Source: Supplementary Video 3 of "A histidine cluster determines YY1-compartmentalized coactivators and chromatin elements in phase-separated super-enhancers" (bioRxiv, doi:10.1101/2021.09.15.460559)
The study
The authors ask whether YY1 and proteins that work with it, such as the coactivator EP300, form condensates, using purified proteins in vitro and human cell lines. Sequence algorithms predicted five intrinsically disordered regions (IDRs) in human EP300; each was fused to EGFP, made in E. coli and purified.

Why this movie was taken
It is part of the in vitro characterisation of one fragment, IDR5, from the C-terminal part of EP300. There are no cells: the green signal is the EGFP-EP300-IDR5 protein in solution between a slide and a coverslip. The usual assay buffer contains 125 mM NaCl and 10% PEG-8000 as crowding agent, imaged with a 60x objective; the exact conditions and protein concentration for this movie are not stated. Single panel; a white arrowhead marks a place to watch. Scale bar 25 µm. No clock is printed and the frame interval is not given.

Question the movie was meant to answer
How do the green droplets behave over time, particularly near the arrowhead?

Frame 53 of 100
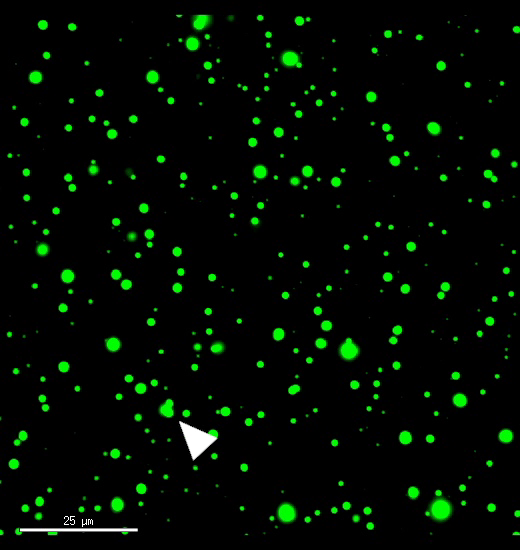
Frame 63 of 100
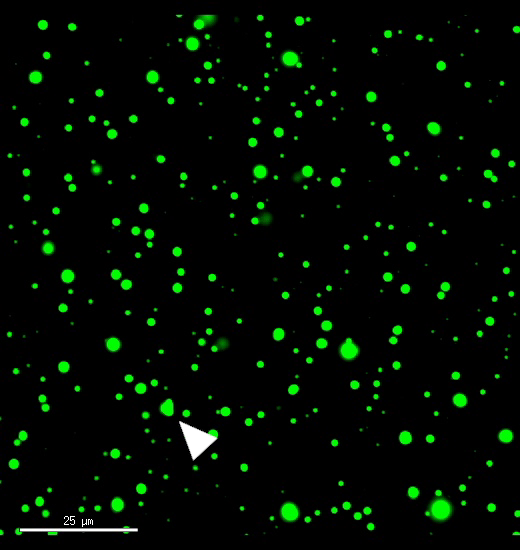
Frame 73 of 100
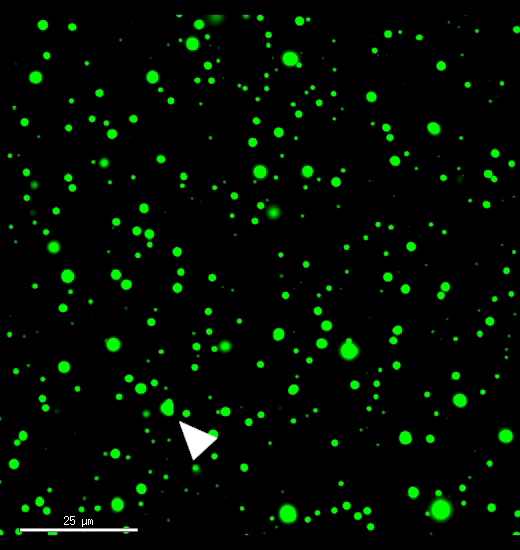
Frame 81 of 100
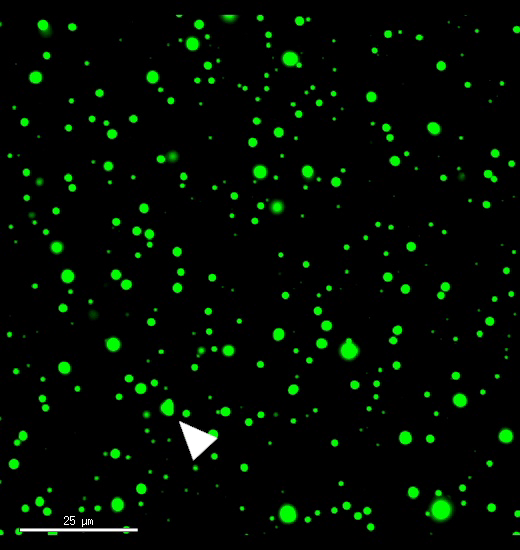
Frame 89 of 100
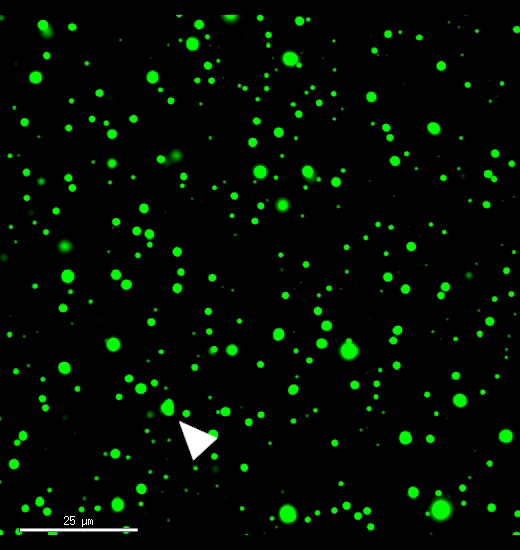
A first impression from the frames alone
Three-droplet coalescence with fast neck filling, then near-arrest as a teardrop. The frames show the mobile droplet joining the fixed pair. The exposed notch fills between about frames 57 and 63, and a smooth teardrop then persists to frame 99. My notes measured only about 0.14 µm of flank bulging over frames 63–99, with tip and base immobile. A simple suspended liquid has one capillary relaxation time set by size, viscosity and surface tension, so fast neck filling followed by near-arrest needs something more. Inference: contact-line pinning on glass is likelier than gelation, because the free flank creeps while the ends stay fixed. An elastic or partly aged interior, or a crease hidden by saturation, remains possible.

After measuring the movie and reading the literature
Merged protein droplet stops rounding as a teardrop
When a drifting protein droplet joined two that had not moved, the dent between them filled within seconds but the merged body stayed a teardrop; sticking to the glass is the likeliest reason but was not tested.

What could not be tested comes first: there is no depth view, passivated surface, unsaturated image or suspended fusion, so the cause below is inferred.

In this movie a droplet of EGFP-EP300-IDR5 drifts into focus and joins two neighbours that had not moved. The dent between them fills, and the merged body stays teardrop-shaped. That is confirmed, for one event. Later frames are stored in near-duplicate pairs, and matching by eye to Fig 3F suggests about 1 s per distinct image. Notch depth falls from 0.30 to about 0.08 µm, with a time constant near 8 file frames, roughly 4 s. Aspect ratio drops from 1.39 to 1.25 by frame 63 and is then flat at the mid threshold. Higher thresholds show creep, so I claim a slowdown of at least about five-fold, not a stop.

The first reader favoured pinning to glass. Their starting argument was too strict, because even a simple liquid fills small dents faster than it rounds; my calculation gives about three-fold. Positional evidence is better but mixed. Outer edges of attached droplets were held in three of four attached droplets, in two of three movies. In Video 3 both ends lie within about 0.06 µm of their old places while the free flank moved 0.18 µm. In the YY1 movie the fixed edge stays put, the partner's end retracts about 0.5 µm, and the body nearly rounds.

Other measurements go against this. In the IDR3 movie the fixed droplet's far edge retracts 0.23 µm, yet that body also slows and remains non-round. In Video 3 the right sides of the attached droplets moved outward by 0.13-0.19 µm. Pinning is therefore at most partial, and I put it near 50%.

An elastic or aged interior is the main rival. Photobleaching recovery in the paper is slow and incomplete, and about 13 of roughly 109 static objects stay non-round throughout, which either cause could explain. Against it, YY1 has the slowest recovery but rounds furthest. Ordinary multi-mode viscous relaxation could explain the IDR3 movie, and less easily this one.

Fig 3F already shows the event up to 12 s, apparently ending near frame 67, and the paper calls it coalescence. The later slow phase is not plotted. Adhesion of condensates to glass is a recognised problem (PMC11145189), and arrested coalescence is known for FUS (PMC8811844). What remains new is a single example. Unsaturated z-stacks on passivated and bare glass would decide the cause.

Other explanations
1. Elastic, aged or viscoelastic interior, about 27%. FOR: paper FRAP is slow and incomplete (IDR5 tau 126.7, about 0.65 at 400 s); Video 2 slows without a held edge; about 13 of roughly 109 static objects, after removing 5 arrowhead or scale-bar objects, are non-round throughout, which this rival explains as well as pinning does. AGAINST: YY1 has the longest FRAP tau (273.8) but rounds furthest; the notch and flanks keep moving. Older stiff droplets joined by a soft newcomer would also hold their ends: not excluded.
2. Ordinary viscous rounding with several shape modes and no arrest, about 17%. The first reader's premise of one capillary time is too strict. A suspended-viscous-sphere formula gives about 3-fold between modes 2 and 6. That could cover Video 2 (2.6-3.7-fold), but less easily Video 3 (at least about 5-fold); the margin is thin at high thresholds.
3. Hidden crease, focus or saturation effect, about 6%. Saturation hides any interior boundary and the newcomer arrives out of focus, but neighbours stay sharp and drift is about 0.1 px.

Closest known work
NEAREST: PMC11145189 (opened, passages): condensates adhere to and spread on glass, altering material properties; passivation is advised and fusion is measured by aspect ratio. Left as new: only this example, one fused body whose two ends stay where two attached droplets were.
PMC8811844 (opened): FUS LC arrested coalescence from cold-induced kinetic trapping, still liquid by FRAP. Same outcome, other cause.
PMC8514506 (opened): fusion speed depends on viscoelastic shear relaxation. Supports rival 1; optical tweezers.
PMC11788481 (opened): simulated sticker-spacer arrest, no surface.
PMC11919390 (opened): Ddx4N contact angles on membrane and glass; no fusion or pinning result in the passages read.
PMC9691727 (opened): EGFP-YY1 droplet fusion in a glass-bottom dish; no arrest in the passages read.
PMC7221930 and PMC10439220 (listing only): coalescence of non-biological drops on surfaces.

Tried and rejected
Drift or splicing as cause: drift about 0.1 px, regular duplicate pairs. Full arrest: not kept, since higher thresholds show creep. The 'one capillary time' argument: weakened. FRAP slowness as sole predictor: YY1 has the longest tau but rounds most, comparing three different proteins. Landing alone as cause of distortion: two droplets that settled have AR about 1.08-1.12. Number of feet as a rule: narrowed because Video 2 goes against it. NOT RUN (tool calls spent): drift-corrected edge comparison in Videos 1 and 2, and end positions at other thresholds. CANNOT BE RUN: z-profile, suspended fusion, unsaturated interior.
Correction to the first draft: Video 2's far-edge retraction is 0.23 µm, not 0.16.

